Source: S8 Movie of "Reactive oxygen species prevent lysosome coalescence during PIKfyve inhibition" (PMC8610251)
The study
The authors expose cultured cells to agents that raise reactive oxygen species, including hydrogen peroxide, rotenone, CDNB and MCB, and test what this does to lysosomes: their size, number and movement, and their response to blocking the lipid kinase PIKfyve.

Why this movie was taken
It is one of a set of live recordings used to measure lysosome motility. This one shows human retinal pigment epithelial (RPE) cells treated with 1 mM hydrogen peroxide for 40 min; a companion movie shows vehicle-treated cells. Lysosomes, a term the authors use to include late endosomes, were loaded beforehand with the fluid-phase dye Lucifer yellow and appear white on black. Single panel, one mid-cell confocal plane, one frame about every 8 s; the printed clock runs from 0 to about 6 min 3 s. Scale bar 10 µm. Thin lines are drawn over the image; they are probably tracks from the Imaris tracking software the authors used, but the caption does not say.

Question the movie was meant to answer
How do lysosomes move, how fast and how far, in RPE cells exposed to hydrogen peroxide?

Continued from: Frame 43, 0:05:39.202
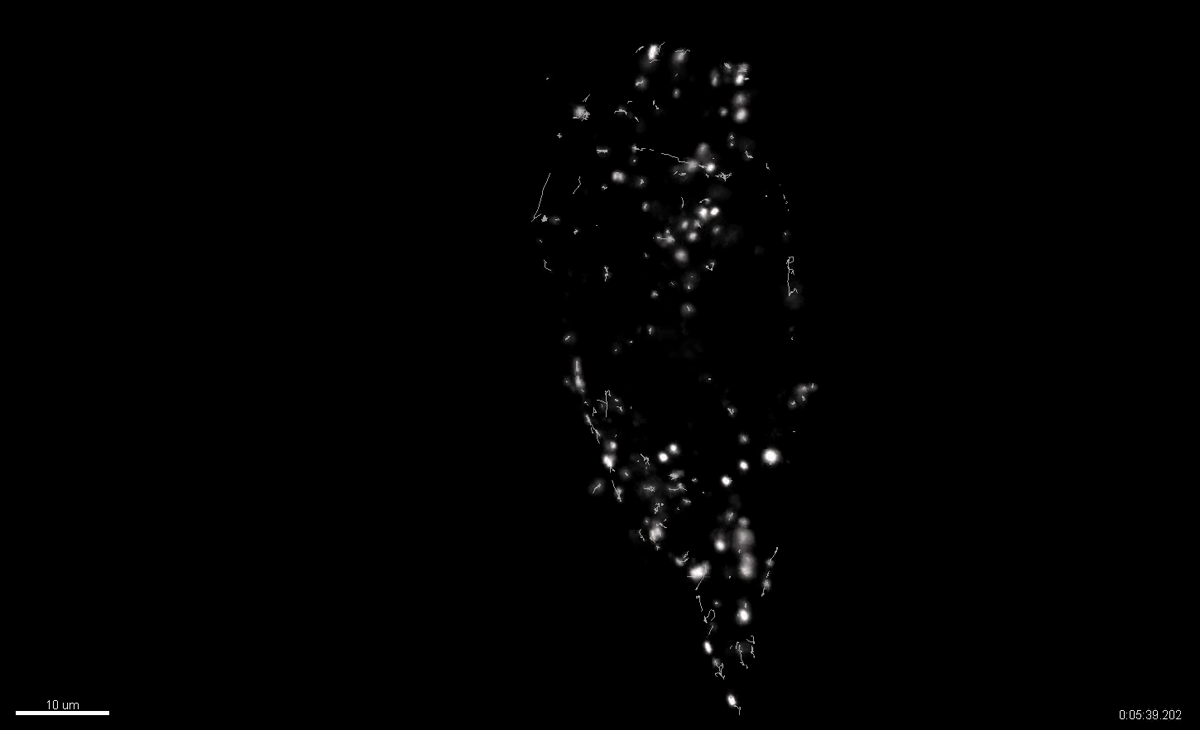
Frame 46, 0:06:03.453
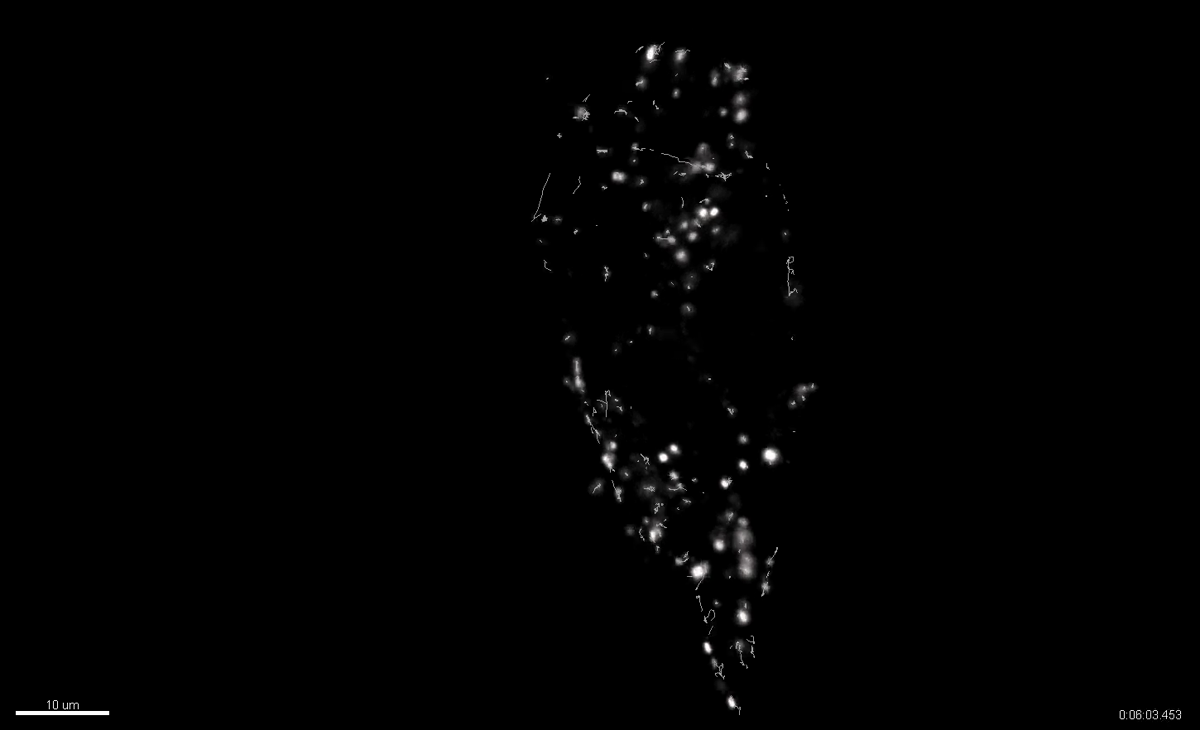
Directed transport continues to the end. The lysosome returning along the flank at the pair's side covers about 3.4 µm toward the broad end in the first 16 s, with one 8 s step of 1.9 µm (0.23 µm/s), the fastest seen here, then is lost beside the large hazy lysosome. Having gone out, parked and come back along one path, it shows that both directions of transport still work in this peroxide-treated cell.

The lysosome on the taper's margin does not extend its move; it advances slightly, then slips back about half a micrometre toward the tip. The large lysosome at the taper's entrance only wavers by about a quarter of a micrometre.

The lysosome on the long track creeps another half micrometre into the hazy cluster, while the compact bright neighbour ahead of it fades. Two lysosomes at the broad end also blur, so these changes probably reflect shifts in depth. The stacked lysosomes in the taper dim further, the upper one by about a seventh, which a shift in depth or slow dye loss could each explain.

Most other lysosomes jostle in place. Limited transport survives peroxide, but whether peroxide slowed it requires the vehicle-treated cells.

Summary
Lysosomes take dye delivered by endocytosis and, in mammalian cells generally, are carried along microtubules by kinesin and dynein, with long pauses between runs. In this RPE cell, treated for 40 min with 1 mM peroxide, lysosomes stay spread along the cell throughout 0:00–6:03, and most only jostle.

A few small ones run, mainly along the margins. One on the flank opposite the bright pair covers roughly 17 µm of path from 1:53 to 5:15, with pauses. On the pair's flank, one runs 2.2 µm by 0:25; another goes about 7 µm toward the taper from 3:22 to 4:35, parks, and from 5:31 returns about 4.6 µm. A lysosome at the taper's edge travels 3.3 µm tipward by 1:45. Larger ones creep: the one on the long track across the broad end moves 1.4 µm by 0:57, nearly stalls, and totals about 4 µm. Two on the taper's margin each move 1.5–2 µm, in opposite directions. The stop-and-go motion and reversals probably reflect intermittent engagement of opposing motors. ER tethers can also restrain lysosomes in other cells (PMC8316374).

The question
In this cell, most lysosomes move less than a micrometre. The fastest net steps are 0.22–0.23 µm/s over 8 s, and the longest run is roughly 17 µm; the long-track creeper averages about 0.01 µm/s. Sampling every 8 s may hide faster bursts and stops. From one frame to the next, only about 2–4% of spots shift more than 0.4 µm, against 13–16% in the vehicle-treated companion cell and about 1% or fewer in a companion nocodazole-treated cell. Motility therefore looks reduced but not abolished. That is one cell each, with the control cell more crowded and differently shaped, so it supports slowing by peroxide without proving it. Direct motor damage is one possible cause: 1 mM peroxide reduces movement by the kinesin KIF1A in vitro (PMC13196361).

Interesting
1. The longest runs follow the cell's margins, while the central lysosomes stay nearly still. Marginal microtubules, less crowding, or weaker ER tethering there could favour transport; small size may matter too. Confidence is moderate for the pattern, low for the cause. Faster imaging with labelled microtubules and ER, with and without peroxide, would test it.

2. The bright touching pair loses its gap by 0:57, and by 5:39 a single round body moves 0.75 µm as one unit. Fusion is possible, as is one lysosome lying behind the other. Confidence is low. Fast z-stacks with two differently loaded dyes would test it.

3. The stacked lysosomes in the taper turn diffuse and lose about a third of their in-plane signal from 0:09 to the end, while a close neighbour stays constant. A shift in depth is likeliest, but swelling or partial leakage is not excluded. Volume imaging, a membrane marker and galectin-3 recruitment would separate these.

